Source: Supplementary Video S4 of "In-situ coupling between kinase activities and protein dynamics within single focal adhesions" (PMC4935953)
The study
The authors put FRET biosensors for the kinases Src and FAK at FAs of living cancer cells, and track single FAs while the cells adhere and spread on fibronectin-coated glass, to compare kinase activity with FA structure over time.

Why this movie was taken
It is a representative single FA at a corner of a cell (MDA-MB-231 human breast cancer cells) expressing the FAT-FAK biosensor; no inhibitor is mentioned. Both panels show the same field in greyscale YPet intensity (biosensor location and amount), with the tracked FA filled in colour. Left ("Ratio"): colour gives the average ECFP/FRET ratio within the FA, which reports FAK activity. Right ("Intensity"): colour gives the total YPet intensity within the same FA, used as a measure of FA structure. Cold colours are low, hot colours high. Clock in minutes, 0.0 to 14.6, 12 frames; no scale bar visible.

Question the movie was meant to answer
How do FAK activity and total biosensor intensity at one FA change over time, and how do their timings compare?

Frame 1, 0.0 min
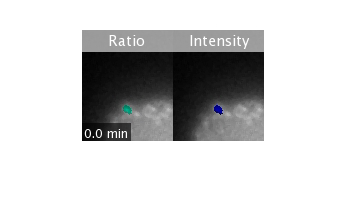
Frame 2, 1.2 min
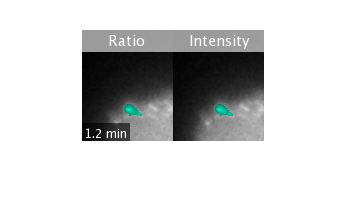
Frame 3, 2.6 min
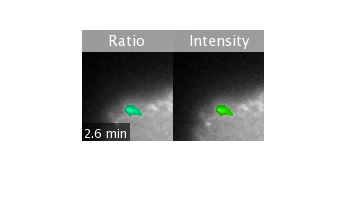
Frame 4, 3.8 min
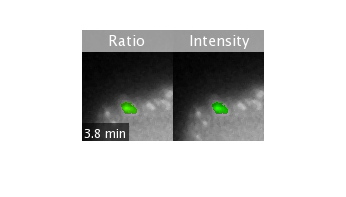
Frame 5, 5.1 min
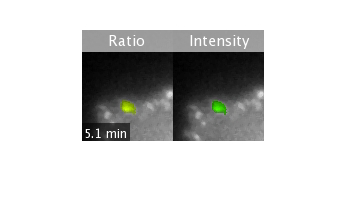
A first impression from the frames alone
Sensor loaded early keeps a low average FAK activity; sensor loaded late keeps a high one, as if the adhesion has memory. Frames: from 0.0 to 2.6 min total YPet climbs from the bottom to mid-scale while the ECFP/FRET ratio barely moves from low-to-middle. From 10.6 to 14.6 min total YPet again climbs, largely through the outer lobe, and the ratio stays almost flat but near the top. Inference: the early plaque needed several minutes to become highly active. If the late lobe followed the same age-dependent course, it should pull the average down, and it does not visibly do so. Either new plaque joins an already active environment (trans-phosphorylation, retained Src, tension), or a cell-wide change in kinase/phosphatase balance sets the ratio regardless of plaque age. The display gives only a whole-adhesion average, so a rising inner body could hide a low lobe.

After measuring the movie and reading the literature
Flat late kinase activity is only a pause
In the one adhesion filmed, kinase activity stays flat while a late lobe grows, but it dips as the lobe appears, and the paper's own graph shows it climbing again just after the movie stops, so the flat stretch is no evidence that new material starts out active.

Memory cannot be tested directly here: each frame gives one average ratio, body and lobe cannot be separated, and no phosphorylation-dead sensor is available. What follows concerns one adhesion.

The first reader saw sensor recruited early showing low average FAK activity, and sensor recruited late joining an adhesion whose average stays high. Both flat stretches are real. On the decoded colour scale, intensity rises from 0 to 0.55 in 2.6 min while the ratio moves from 0.30 to 0.35; from 10.6 to 14.6 min intensity rises from 0.87 to 1.01 and the ratio stays at 0.94-0.95. But the late increment is a quarter of the early one, and the average does respond: between 9.4 and 10.6 min, as the outer spike enlarges, it drops from 1.01 to 0.94, the only clear fall in the film.

The lobe is substantial. Pixels outside the earlier body reach 37% of the mask, an upper limit because the adhesion moves; after registration 21-30% of late brightness is in plaque at most 4 min old. A low lobe could hide under a moderately brighter body.

The decisive evidence is already printed. Fig. 4d follows this adhesion to 20 min: peak at about 9.5 min, dip, plateau, then a steep second rise from about 15.5 min, just after the movie and the plotted intensity rise end. Late loading is thus followed by a later ratio rise, much as early loading was. The reason to invoke memory disappears, though memory is not disproved.

Why activity pauses is unresolved. A pixel-age model trained on the first eight frames predicts the last four better than a clock (error 0.036-0.048 versus 0.082). Yet fitted to all frames it has no late advantage, I knew Fig. 4d beforehand, and on a second FAK adhesion, S7, it fails as the clock does. S7 pauses and rises again while its area shrinks, which favours intrinsic waves. The source describes oscillatory kinase curves and PMC12494029 reports roughly 5-min force and FAK waves. Diffuse sensor may also contribute: surrounding signal falls from 0.71 to 0.50 of the adhesion's as the ratio climbs. Bleaching is unlikely (Supplementary Fig. S3a). A whole-cell rise exists but is about four times slower, in another cell (Fig. 2c).

The full pattern appears in 0 of 4 other single-adhesion movies; early flat loading in 1 of 2 other FAK adhesions and 0 of 2 Src adhesions. The flat stretches are real and already plotted; the memory reading is not supported.

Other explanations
1. Memory or active environment (new plaque starts high), about 0.10. For: high flat average while up to about a third of the mask is new. Against: dip at lobe onset; second rise after 15.5 min. A rising body can hide a low lobe: with 20% at 0.302, a body at 1.12 gives 0.953, within the later plotted range. Not excluded.
2. Cell-wide ratio rise (kinase/phosphatase balance), about 0.2 as main cause. For: Fig. 2c whole-cell ratio climbs from about 0.77 to 0.93 in about 77 min, with a shoulder at 30-45 min; S3 hue position 0.28 to 0.74 over about 73 min, falling after PF228. Against: that averages about 0.002 per min, while this adhesion gains 0.085 in 9.4 min, about 0.009 per min; S6 and S7 go up and down over minutes. It is a different cell, so it does not test this one.
3. Diffuse-cytosol contamination, about 0.3 as an important contributor. For: ring signal 0.71 of adhesion signal at 2.6 min, 0.50 at 9.4 min; Spearman of ratio with ring fraction -0.85 (n=12, both trend in time, so weak). Methods give no local background subtraction for the adhesion ratio. Against: the sensor falls with PF228 (Fig. 2c-d), so kinase contributes.
4. Waves versus dilution: see best explanation.
5. Colour clipping: plateau appears in Fig. 4d independently of colour, so it is not made by the colour scale.
6. Photobleaching: Supplementary Fig. S3a shows FAT-FAK YPet flat to slightly rising over 20 min (5.55 to 5.67), in a different stable cell; YPet only.
Probabilities overlap because causes can combine.

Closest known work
PMC4935953 (source, opened): the same adhesion plotted for longer; same early lag and plateau; no sub-adhesion or age analysis.
PMC12494029 (opened by passages; Sci Adv 2025), nearest independent paper: FA-targeted FAK FRET with traction force; synchronized force/FAK oscillations in growing adhesions, about 5-min periodicity, force leading FAK by 32 s, FAK leading area by about 21 s. Same: non-monotonic FAK activity during growth. Differs: micropillars, FAK leads area rather than lags, no plaque-age test in the passages read.
PMC2934852 and PMC5567257 (not opened, abstract openings only): loosely related.
Left as new: only an untested body-versus-lobe age idea.

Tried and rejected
Body-versus-lobe ratio: impossible, one colour per adhesion. First pixel-age simulation used the observed average as a single-age course and underpredicted (0.70 at 9.4 min); replaced by a fitted model. First drift estimate (6-8 px) was contaminated by the static time label and discarded. The two later registrations differ (3.6 px vertical; 3.0 vertical and 2.2 horizontal), so I report registered and unregistered results. Pixel-age model on S7: against it. S3 rim puncta versus rim background: segmentation returned no pixels, no conclusion. S6 after PF228: ratio is at the bottom of its display while the sensor loads, so it cannot serve as a dead-sensor control. Searches for memory, age and sub-adhesion phosphorylation gave nothing closer.

